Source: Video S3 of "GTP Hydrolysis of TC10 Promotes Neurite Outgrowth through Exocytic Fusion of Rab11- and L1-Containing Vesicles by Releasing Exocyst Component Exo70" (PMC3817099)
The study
The authors use FRET sensors, knockdown and live imaging in PC12 cells, N1E-115 cells and rat hippocampal neurons to ask how TC10, a Rho family GTPase already known to be found on vesicular structures and the plasma membrane, acts in membrane trafficking during neurite outgrowth.

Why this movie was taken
It is part of the description of TC10-containing vesicles in living neuronal cells. A mouse N1E-115 neuroblastoma cell expresses mCherry-TC10 (shown in magenta), which marks where TC10 protein is, not whether it is active. The cell was serum-starved for 6 h before imaging, a treatment used to promote growth cone spreading. Single panel: mCherry signal superimposed on the grey DIC image, which shows cell outline. The caption names growth cone and neurite shaft. One frame about every 20 s; printed clock is min:sec, from 00:00 to 25:28. The caption gives a 10 µm bar, but it is not evident in the two frames seen.

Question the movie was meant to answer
Where are TC10-labelled structures in the growth cone and neurite shaft, what shape are they, and how, if at all, do they move or change over time?

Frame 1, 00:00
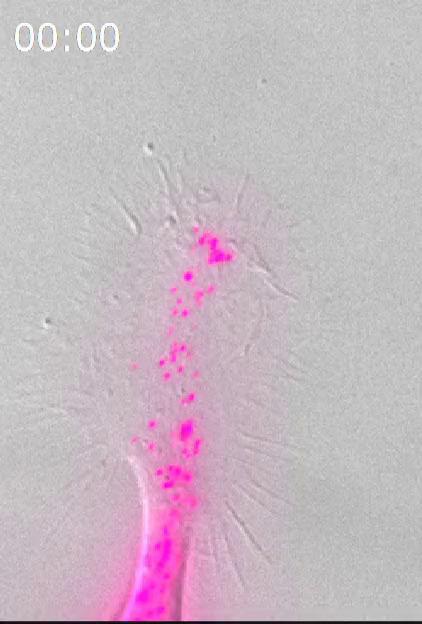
This neuroblastoma cell has spread a broad, thin growth cone at the end of a thicker neurite shaft, and mCherry-TC10 shows where the GTPase sits within it. In growth cones generally, actin bundles and meshwork drive the flat periphery, while microtubules running from the shaft into the central domain carry membrane vesicles in both directions. Exocytosis supplies the membrane needed for extension, and endocytosis retrieves it. Lipid-anchored TC10 can sit on vesicles and on the plasma membrane, so the movie asks which compartments carry it here and whether they travel, linger or change shape.

At the start, TC10 is concentrated on discrete, mostly round puncta strung from the shaft mouth along the growth cone's axis, probably following microtubules, which are unlabelled. Several larger patches, including one near the distal end of this track, may be clustered vesicles or bigger endosome-like compartments. The filopodia and thin margin fringing the cone hold almost no puncta, but a faint diffuse signal across the lamella fits a plasma membrane or cytosolic pool. The shaft's stronger signal partly reflects its thickness and out-of-focus light. One frame cannot reveal direction of transport, fusion or TC10 activity.

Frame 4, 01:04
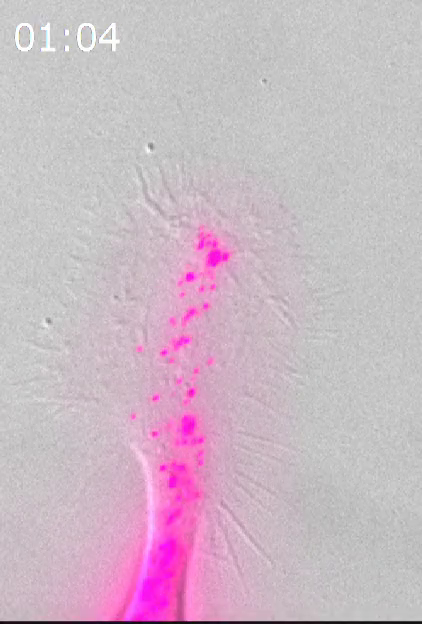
The growth cone holds its large TC10 compartments in place while smaller TC10 vesicles shuffle around them. The distal cluster, the bright round punctum just behind it and the large body near the shaft mouth all persist with little displacement, so they are probably tethered or too big to travel readily. In the middle of the cone, neighbouring puncta have drawn together into short, slanted patches; these could be crowded vesicles, tubules or fused membrane, which this resolution cannot separate. The whole cell's TC10 signal, shaft included, is also about a quarter brighter at 01:04 than 20 s earlier, so exposure or focus may make close neighbours look merged.

Several small puncta beside the shaft mouth drift steadily toward the tip, as does the shaft's thick edge. That shared direction suggests part of their movement is bulk advance of the thicker cytoplasm, with motor-driven transport possibly added. Faster runs could fall between frames about 20 s apart.

At the periphery, filopodia rearrange, presumably through actin turnover, yet almost no puncta enter the margin, so TC10 vesicles remain in the central domain.

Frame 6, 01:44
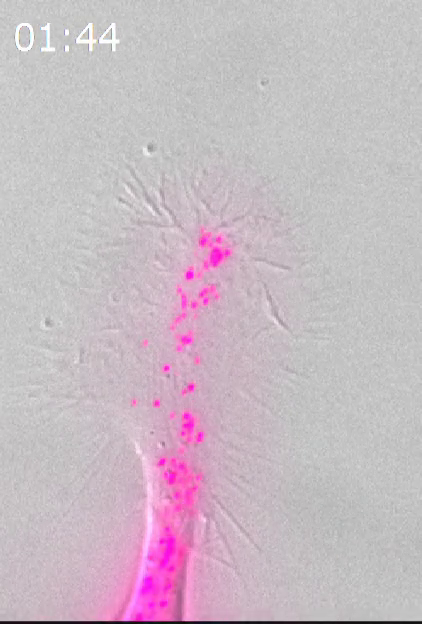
The growth cone redistributes its smaller TC10 vesicles while keeping two distal landmarks, the tip cluster and the round punctum behind it, almost stationary. The large body near the shaft mouth now resolves into several puncta, so it was probably a cluster of vesicles, not a single compartment too big to move. The slanted mid-cone patches also come apart, while vesicles farther toward the tip form a new group and a short curved string. This favours transient crowding over lasting fusion, although the whole cell's TC10 signal has also fallen back from its brief brightening at 01:04, which could account for some of the separation.

The shared drift beside the shaft mouth has largely stalled: the shaft's thick edge barely advances, and the neighbouring puncta shift unevenly. Bulk flow therefore cannot explain all the movement; short motor-driven runs interrupted by tethering would fit, but 20 s sampling makes identities uncertain. Actin-rich ribs become more pronounced around the tip, yet TC10 vesicles still do not enter the margin.

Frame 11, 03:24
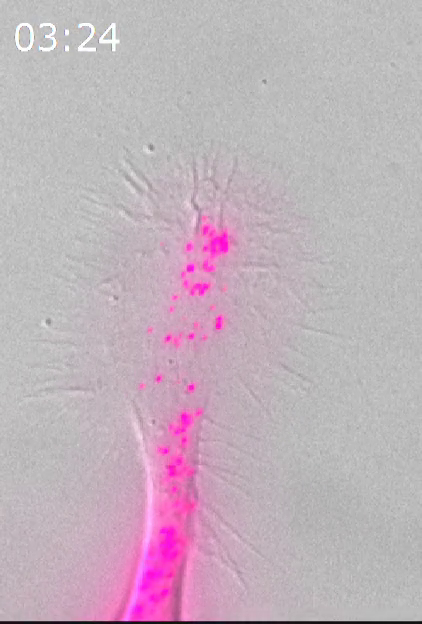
The growth cone now sends at least one TC10 compartment toward its tip in what looks like an anterograde run. A bright, slightly elongated punctum leaves the group at the shaft mouth, covers most of the distance in a single interval around 02:24-02:44, then slows in mid-cone. A nearby punctum on the axis barely moves, while those on the other side creep forward. Such uneven motion fits a motor-driven run along a microtubule followed by tethering, although the long jump makes the punctum's identity probable, not certain.

Vesicles behind the tip cluster briefly align into a slanted streak, then separate into a curved string, again favouring transient crowding over fusion. The cluster itself persists and edges forward.

The stall noted earlier was only temporary: the shaft's thick edges now extend farther into the cone. Puncta at the shaft mouth creep only about a quarter as far as the edge does, so the neurite is probably building new shaft around its cargo more than carrying it along. TC10 is almost absent from the actin-rich margin, but by 03:24 one faint punctum lies out in the flat lamella beside the tip cluster.

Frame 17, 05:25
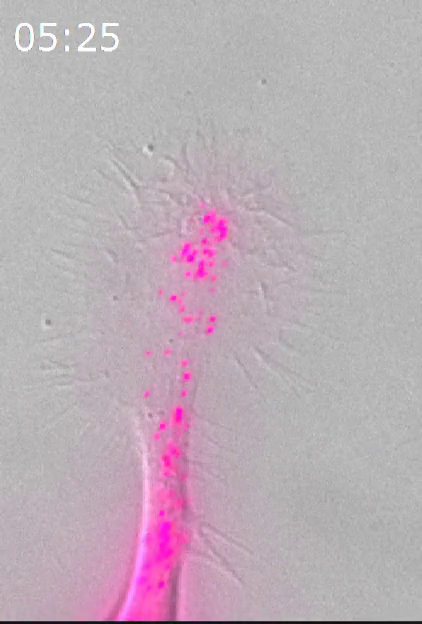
The growth cone carries TC10 vesicles in both directions while its cargo gathers distally. Two neighbouring puncta beside the axis part around 04:24-04:44: one moves toward the tip, the other slips back toward the shaft. Shared cytoplasmic flow cannot easily split them, so opposing kinesin and dynein activity on microtubules is likely, with neither visible here. Just beside them, an axial punctum only creeps forward, as if tethered.

The bright elongated punctum in mid-cone stays parked for nearly two minutes, then resolves into two at 05:25. It may have divided, or been two touching vesicles all along.

Smaller mid-cone vesicles shift forward, those behind the tip cluster gather into clumps, and the cluster itself advances. The shaft's edges have stopped extending; its mouth narrows instead, and vesicles there line up nearly single file, consistent with consolidation of the neurite. Filopodia keep remodelling without TC10 puncta, although one or two faint puncta linger in the flat lamella beside the cluster until about 04:24, so exclusion from the thin periphery is not absolute.

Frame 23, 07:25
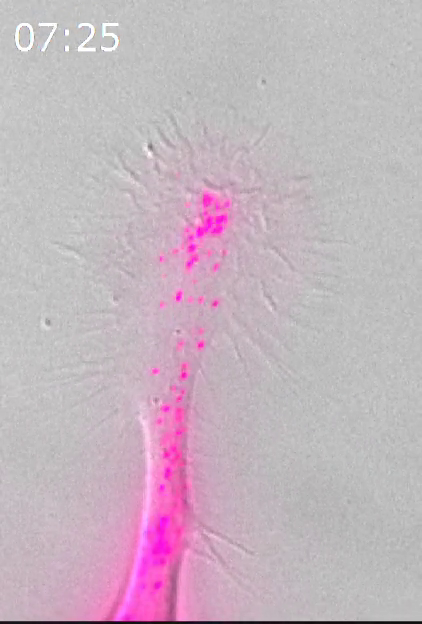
The growth cone concentrates its TC10 vesicles further behind the tip. The tip cluster lengthens forward into a string in the first 40 s and then nearly stops. The clumps behind it draw up until, by 07:25, the two form one nearly continuous aggregate. Its members loosen and regroup on the way, so this is probably collection of separate vesicles where the microtubule track ends, with no clear sign of fusion.

The mid-cone pair now separates completely. One vesicle stays almost parked, while its partner slips back toward the shaft by 06:25 and then reverses, creeping forward again. Such a reversal beside a stationary neighbour strengthens the case for competing opposite-direction motors and local tethering, but it does not settle whether the pair came from one divided compartment. An axial punctum near the shaft mouth also holds its place for two minutes.

The shaft's edges do not advance, yet its single file of vesicles reaches farther into the cone, so cargo movement is partly uncoupled from shaft extension. On one flank of the shaft mouth the last lateral filopodia fade out by about 07:05, as expected where cone base has become shaft. Ahead of the tip cluster, one faint TC10 punctum appears in the flat lamella from 07:05.

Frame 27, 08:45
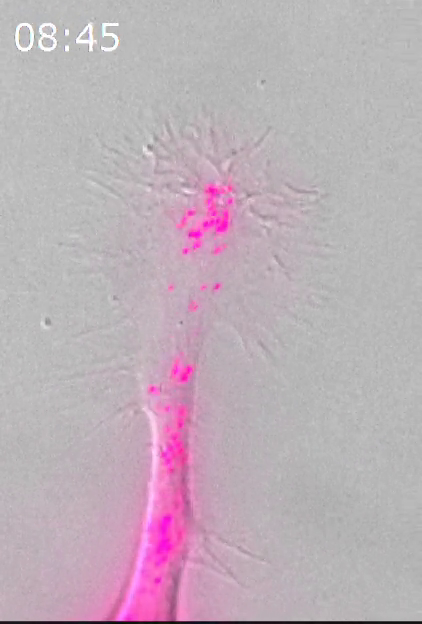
The growth cone sorts its mid-cone TC10 vesicles toward two ends, so the stretch between them thins out. The axial vesicle that earlier crept forward now steps back, then forward, then back twice in longer steps, and by 08:45 appears to have joined a small group just beyond the shaft mouth. On the other side, a mid-cone vesicle seems to advance until it reaches the rear of the distal collection, although its identity is uncertain at 20 s sampling. A neighbour near the edge of the central domain moves forward, back and forward again. These mixed motions again favour bidirectional motors with brief tethering over shared flow.

The distal aggregate loosens into separate puncta, and its front opens into a broken ring around a clear spot. That argues against wholesale fusion; the spot could be an unlabelled vacuole or simply a gap. Actin-rich ribs sharpen around the tip; one faint TC10 punctum stays near their inner ends until 08:25, but none enters the filopodia. Along one side, a thicker core now reaches past the shaft mouth toward mid-cone, suggesting consolidation has resumed even as some cargo moves backward.

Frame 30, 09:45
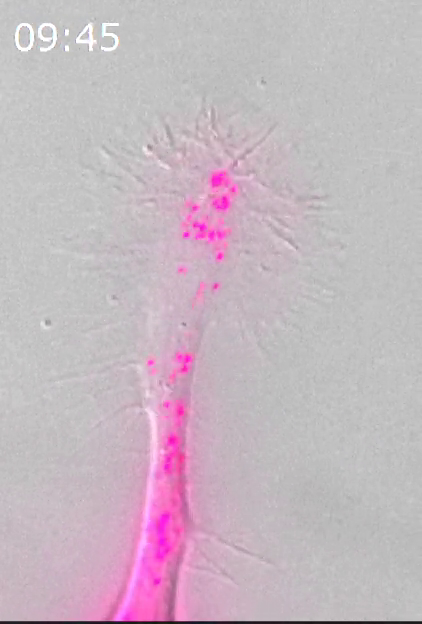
The growth cone appears to contain a TC10-positive tubule. By 09:25 a faint, thin streak lies along the axis in mid-cone, and at 09:45 it is still almost in place. Motion blur from one fast vesicle would be unlikely to recur there, so a membrane tubule, or a row of faint vesicles on one microtubule, fits better. The vesicle beside it slips back toward the shaft by 09:25 and returns by 09:45, ending near its start, while one on the other side advances and then pauses. Near the shaft mouth, a lateral vesicle creeps forward, then jumps in the last interval, which suggests transport switching between tethering and motor-driven runs.

Distally, the broken ring reorganises into two dense clumps with looser vesicles behind, but the clear spot stays between the clumps and moves tipward with them. That persistence supports an unlabelled vacuole or other body that excludes vesicles over a chance gap, without proving it. The front clump advances while filopodia ahead extend, so central cargo may be following the advancing cone; TC10 puncta still stay behind the filopodial margin. Along one side, the shaft's edge steps forward and a faint thick edge begins to show in mid-cone by 09:45, an early sign of new shaft.

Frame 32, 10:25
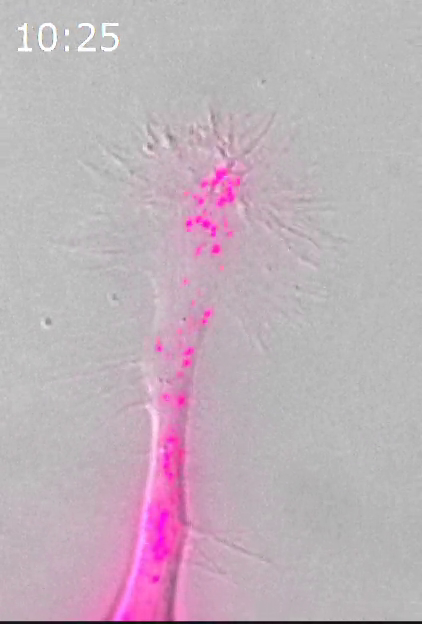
The growth cone now returns TC10 vesicles toward the shaft, probably as a linked pair. By 10:05 the rearmost vesicle of the distal collection seems to have slipped back to the punctum parked in mid-cone. By 10:25 a similar close pair lies well shaftward, just beyond the shaft mouth. Moving together could reflect two vesicles on one dynein-driven track, or two parts of one compartment. At 20 s sampling their identity is probable, not proven, although the shaft-mouth vesicles remain separately visible behind them.

On the opposite side, a lateral vesicle pauses and then moves toward the tip in the same interval that the pair moves back, so shared flow cannot explain both.

The axial streak breaks into faint dots that stay almost in place, which weakens my earlier case for a tubule and favours a row of small vesicles, though a tubule could have fragmented. The dense tip clumps also loosen into puncta around the clear spot without clearly advancing, again consistent with reversible crowding. Meanwhile the thick edge along one side of mid-cone strengthens and reaches farther tipward in each frame, so the neurite is starting to turn this stretch of cone into shaft even while some cargo travels back through it.

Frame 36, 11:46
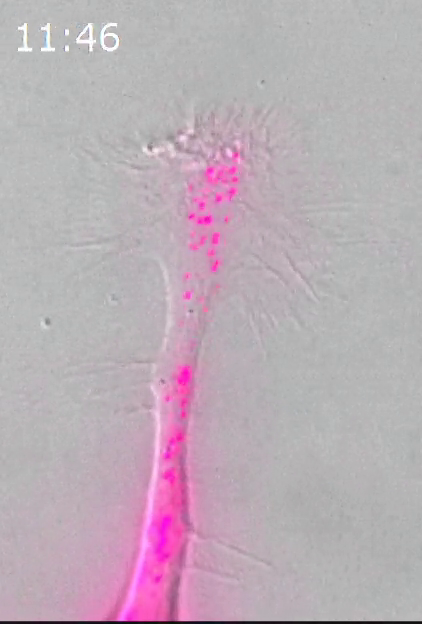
The neurite is turning the base of its growth cone into shaft. The flat lamella on one side draws inward, and a sharp, thick edge now curves up to mid-cone, probably as actomyosin tension and microtubule bundling narrow the base. TC10 traffic in this narrowing zone stays bidirectional. The pair noted earlier keeps moving shaftward and closes in on two axial vesicles, which have meanwhile drawn together into one bright body that itself slips slowly back. This could be docking or fusion, which the resolution cannot separate. On the opposite side, a lateral vesicle holds its place until 11:06, then probably jumps toward the tip by 11:26 and slows, another stop-and-go run against the backward traffic.

The distal collection loosens into a long array of separate puncta, again favouring reversible crowding. Ahead of it the margin grows thicker and more contrasty, probably ruffling, while its filopodia shorten. One TC10 punctum reaches the base of this ruffled zone, so the exclusion noted earlier is less strict there.

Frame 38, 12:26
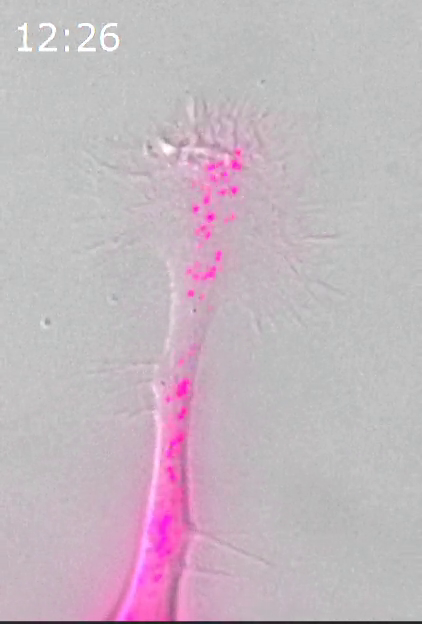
The neurite keeps converting the cone's base into shaft: its lamella draws inward and the curved edge at mid-cone straightens, consistent with continued bundling and tension. Lateral ribs and filopodia beside this zone fade and shorten, probably through actin disassembly, although a small focus shift could contribute. At the tip, the ruffled margin gathers into a transverse ridge, with one or two TC10 puncta still at its base.

Within the narrowing region, several mid-cone TC10 vesicles slip toward the shaft, mostly after 12:05, and by 12:26 meet others in a short curved string across the axis. A bright vesicle just behind them ends almost where it began, so the whole cytoplasm is not simply flowing back; dynein-driven movement into a slowing or tethering zone is more likely.

The bright body near the shaft mouth also moves shaftward only in the second interval. Faint puncta now stand out ahead of it; they could have separated from it or merely become clearer.

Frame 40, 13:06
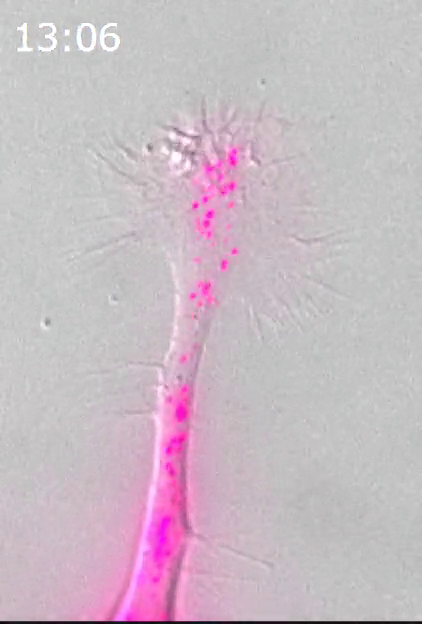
The neurite keeps collecting TC10 vesicles at the narrowing base of its growth cone. The short curved string slips shaftward and breaks up, and by 13:06 its vesicles sit in a compact cluster around the bright vesicle behind, which has hardly moved. With the distal array also nearly still, this supports retrograde transport into a tethering zone over general backward flow. On the opposite side of the cone, an elongated vesicle probably moves shaftward in the second interval while a smaller neighbour creeps toward the tip, though their identities are uncertain.

Near the shaft mouth, the bright body slides back, mostly by 12:46, and merges optically with a stationary punctum. This could be docking, fusion or overlap.

The curved edge shifts inward, so consolidation continues. At the tip, the transverse ridge gathers into a knobbly mass on one side, probably by ruffle folding, and TC10 vesicles stay beside it. Lateral filopodia stand out again, so their earlier fading was partly reversible or due to focus.

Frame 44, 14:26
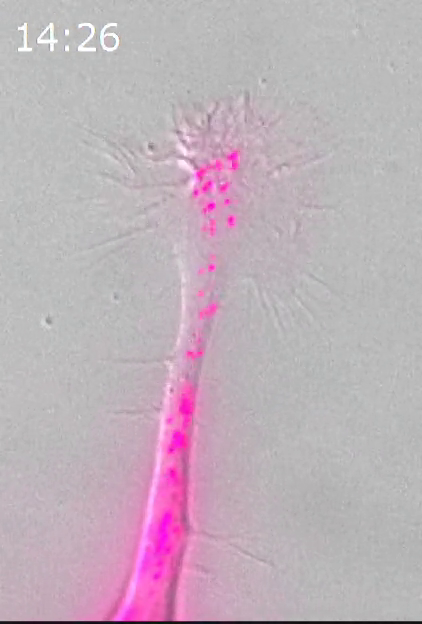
The growth cone breaks up the TC10 cluster at its narrowing base almost as soon as it formed. By 13:26 the vesicles have spread along the axis, some tipward and some shaftward, so the "tethering zone" I proposed was at most a brief stop, and opposing motors remain the simplest explanation.

From 13:46, two vesicles along the side opposite the curved edge probably slip back, reaching the narrow neck as an elongated patch by 14:26. Near the axis, a bright vesicle stays nearly parked over the same period, again arguing against shared backward flow. A further vesicle appears at the rear of the distal array by 13:46 and then edges tipward; its origin is unclear.

At the tip, the knobbly mass shrinks to a small fold drawn toward the axis, probably as the ruffle collapses under actomyosin tension. TC10 vesicles beside it line up across the ruffle's base, without clearly entering the ribbed margin. The curved edge keeps shifting inward, so shaft consolidation continues.

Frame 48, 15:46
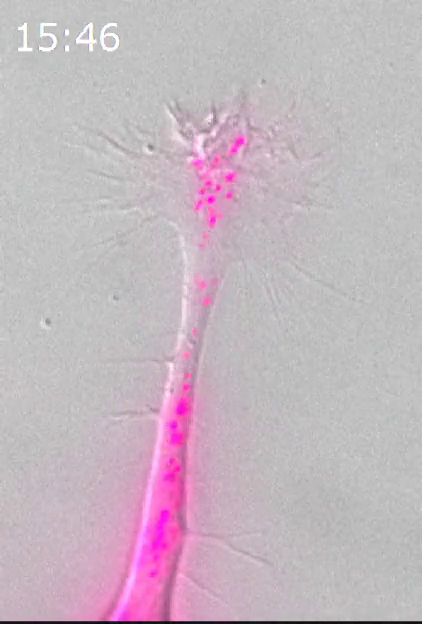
The growth cone sends TC10 vesicles back toward its tip. The axial vesicle that had been nearly parked stays put until 14:46, then advances in similar steps over each interval, with smaller neighbours nearby, and probably reaches the rear of the distal collection by 15:46. A vesicle along one side of that collection also moves tipward early on. Meanwhile the patch at the neck hardly travels and loosens into separate puncta, again pointing to crowding. Selective release onto kinesin-driven tracks fits better than forward flow of the whole cytoplasm.

At the tip, the brightest TC10 compartment changes little until 15:26, then shifts forward and stretches into an oblique body beside the thickened ruffle. It could be a tubule, or two vesicles pulled apart by motors or the moving actin. TC10 is thus less excluded from this zone than first appeared, though filopodia still lack puncta.

The shaft-like edge reaches farther forward, so consolidation continues alongside tipward transport.

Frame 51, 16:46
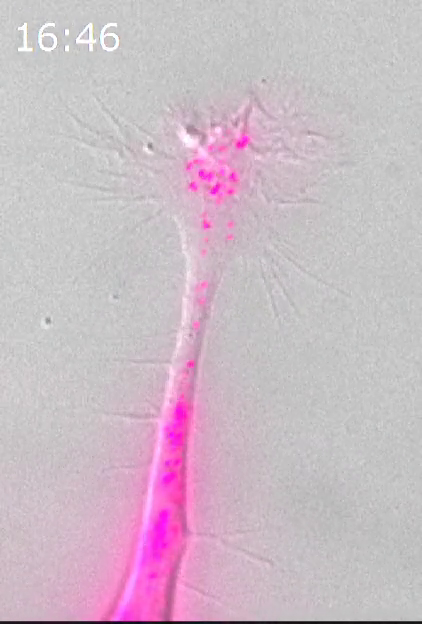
The growth cone gathers its distal TC10 vesicles into a broad, compact cluster behind the ruffle while still sending cargo both ways. Along the side opposite the curved edge, a small vesicle leaves the neck and moves tipward over successive intervals, slowing by 16:46. Another probably slips back from the distal collection toward it, as smaller axial vesicles ahead of the neck hardly shift. Opposing motors with local tethering again fit better than shared flow. In the narrow shaft, a vesicle likewise advances away from a bright, nearly parked body behind it.

The oblique compartment beside the ruffle shortens by 16:06, briefly lengthens, then becomes compact again. It stays in place, so a deformable compartment or a closely spaced pair fits better than the stable tubule or pulled-apart vesicles I suggested earlier.

The ruffle folds into a dense knob on one side, while a rib stands out beyond the TC10 compartment on the other, probably through actin remodelling. The curved edge of the shaft holds still, but the lamella on the opposite flank keeps drawing tipward, so consolidation continues on one side.

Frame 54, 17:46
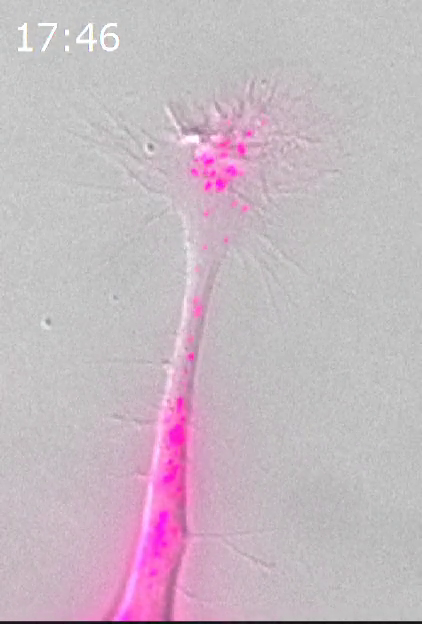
The growth cone resolves its TC10 compartment beside the ruffle into two puncta by 17:06, and they stay separate. This supports the closely spaced pair I favoured over a single deformable body, though division remains possible. A fainter punctum lies just beyond them among the actin-rich ribs, so TC10 vesicles now reach the inner margin, but not its filopodia.

On the axis, a bright vesicle moves tipward by 17:06, slows just behind the distal cluster, and probably joins its rear by 17:46. In the neck, by contrast, two vesicles close up into an elongated patch that slips shaftward, while a neighbour ahead of them stays almost parked. Deeper in the shaft another vesicle moves back toward a nearly stationary one. Opposing motors with local tethering still fit best.

The dense knob opens into a fold and then flattens into a short ridge as fine ribs spread ahead of the cluster, probably renewed actin protrusion. The curved edge barely moves, but the lamella on the opposite flank keeps withdrawing tipward and the neck's flare narrows, so consolidation continues.

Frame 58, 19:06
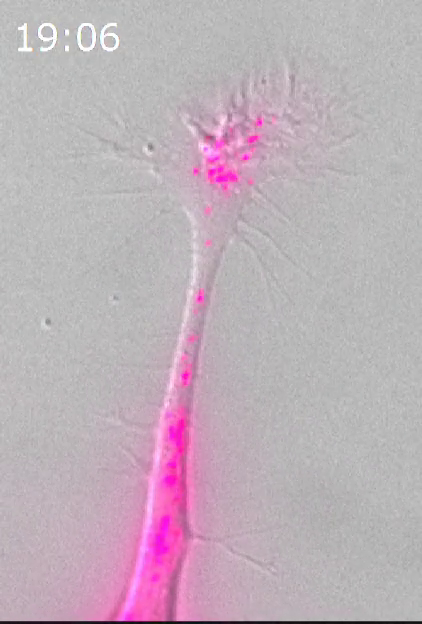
The growth cone strings TC10 vesicles out along the side of its distal cluster toward the ribbed inner margin. The pair beside the ruffle stays separate while others line up behind it from 18:27, forming an oblique string by 18:46. This could mark a microtubule reaching among the actin ribs, though neither that track nor any exocytosis is visible. Filopodia still lack puncta, and vesicles at the cluster's rear crowd into a nearly continuous row.

Behind the cluster, an axial vesicle stays parked while a smaller neighbour creeps shaftward. A lateral vesicle waits until 18:46, then probably moves tipward, again fitting tethering and opposing motors. The neck's elongated patch slips farther shaftward and by 18:27 probably reaches the vesicle behind it. A bright body then appears farther tipward by 19:06. The one vesicle seen descending there is only about a sixth as bright 20 s earlier, so a fast tipward jump fits better, though its identity is unproven.

The ruffle's ridge breaks into ribs and pulls toward the axis in the last interval, probably through actin retraction. The neck's flare keeps narrowing, so consolidation continues.

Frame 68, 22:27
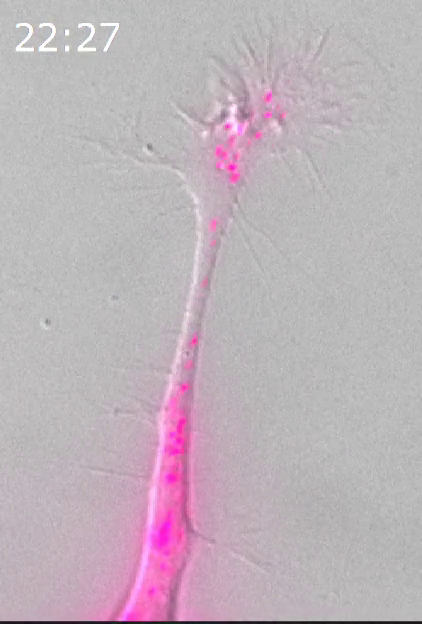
The growth cone advances toward one side and trails a longer, slimmer neurite behind it. Its filopodial fan moves ahead throughout, spreading sideways mainly after 20:47, while the flare at the neck narrows and moves tipward. Actin protrusion in front and bundling behind would explain both.

TC10 vesicles in the oblique string move outward with this advance, suggesting their track, probably microtubules, is being extended or carried into the new growth. They reach among the inner ribs but still not the filopodia. The distal cluster's crowded row breaks apart by 19:47 and regroups more sparsely, again reversible crowding, although some vesicles may simply have left focus.

In the neck, the bright body probably continues tipward in long steps, nearing the cluster's rear by 19:47. From 20:27 to 21:07 a bright vesicle, perhaps the same one, runs back through the neck, while a fainter neighbour stays nearly parked from 20:07 to 21:47. A fast run leaving a parked vesicle behind fits dynein-driven transport with local tethering better than flow. By 22:27 an elongated patch lies ahead of the parked position, perhaps a vesicle dropping back from the cluster's rear, so traffic remains uneven while the tip advances.

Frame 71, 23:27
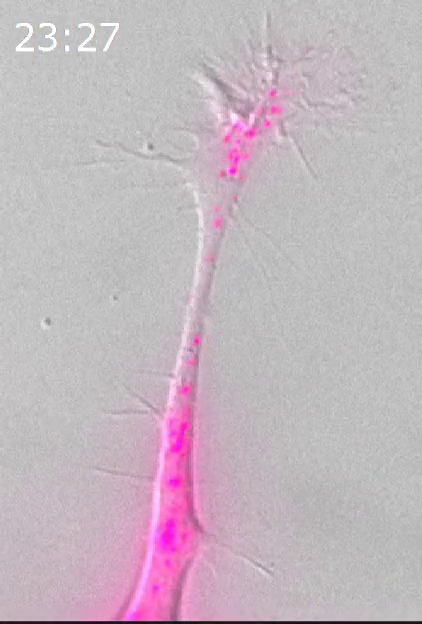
The neurite feeds TC10 vesicles forward through its slim neck while the distal cluster releases at least one back. The rearmost of three neck vesicles advances most by 22:47, then nearly stops. The two ahead creep tipward, with their clearest step in the last interval. A small vesicle leaving the cluster's rear probably slips shaftward over successive frames toward this group. Puncta deeper in the shaft stay almost parked, so opposing motors with tethering still fit better than shared flow. The elongated patch is one of the two creeping tipward, so if it did drop back from the cluster it has since reversed.

The cluster's rearmost vesicles crowd into an elongated patch until 23:07, then loosen. Along its side, the oblique string fills in and links the cluster to the ribbed fan, as expected if cargo follows a microtubule bundle there. Faint puncta appear farther out among the ribs. The ruffle unfolds into thick, forward-pointing ridges as the fan's fine filopodia rearrange, probably through actin remodelling, with little net advance.

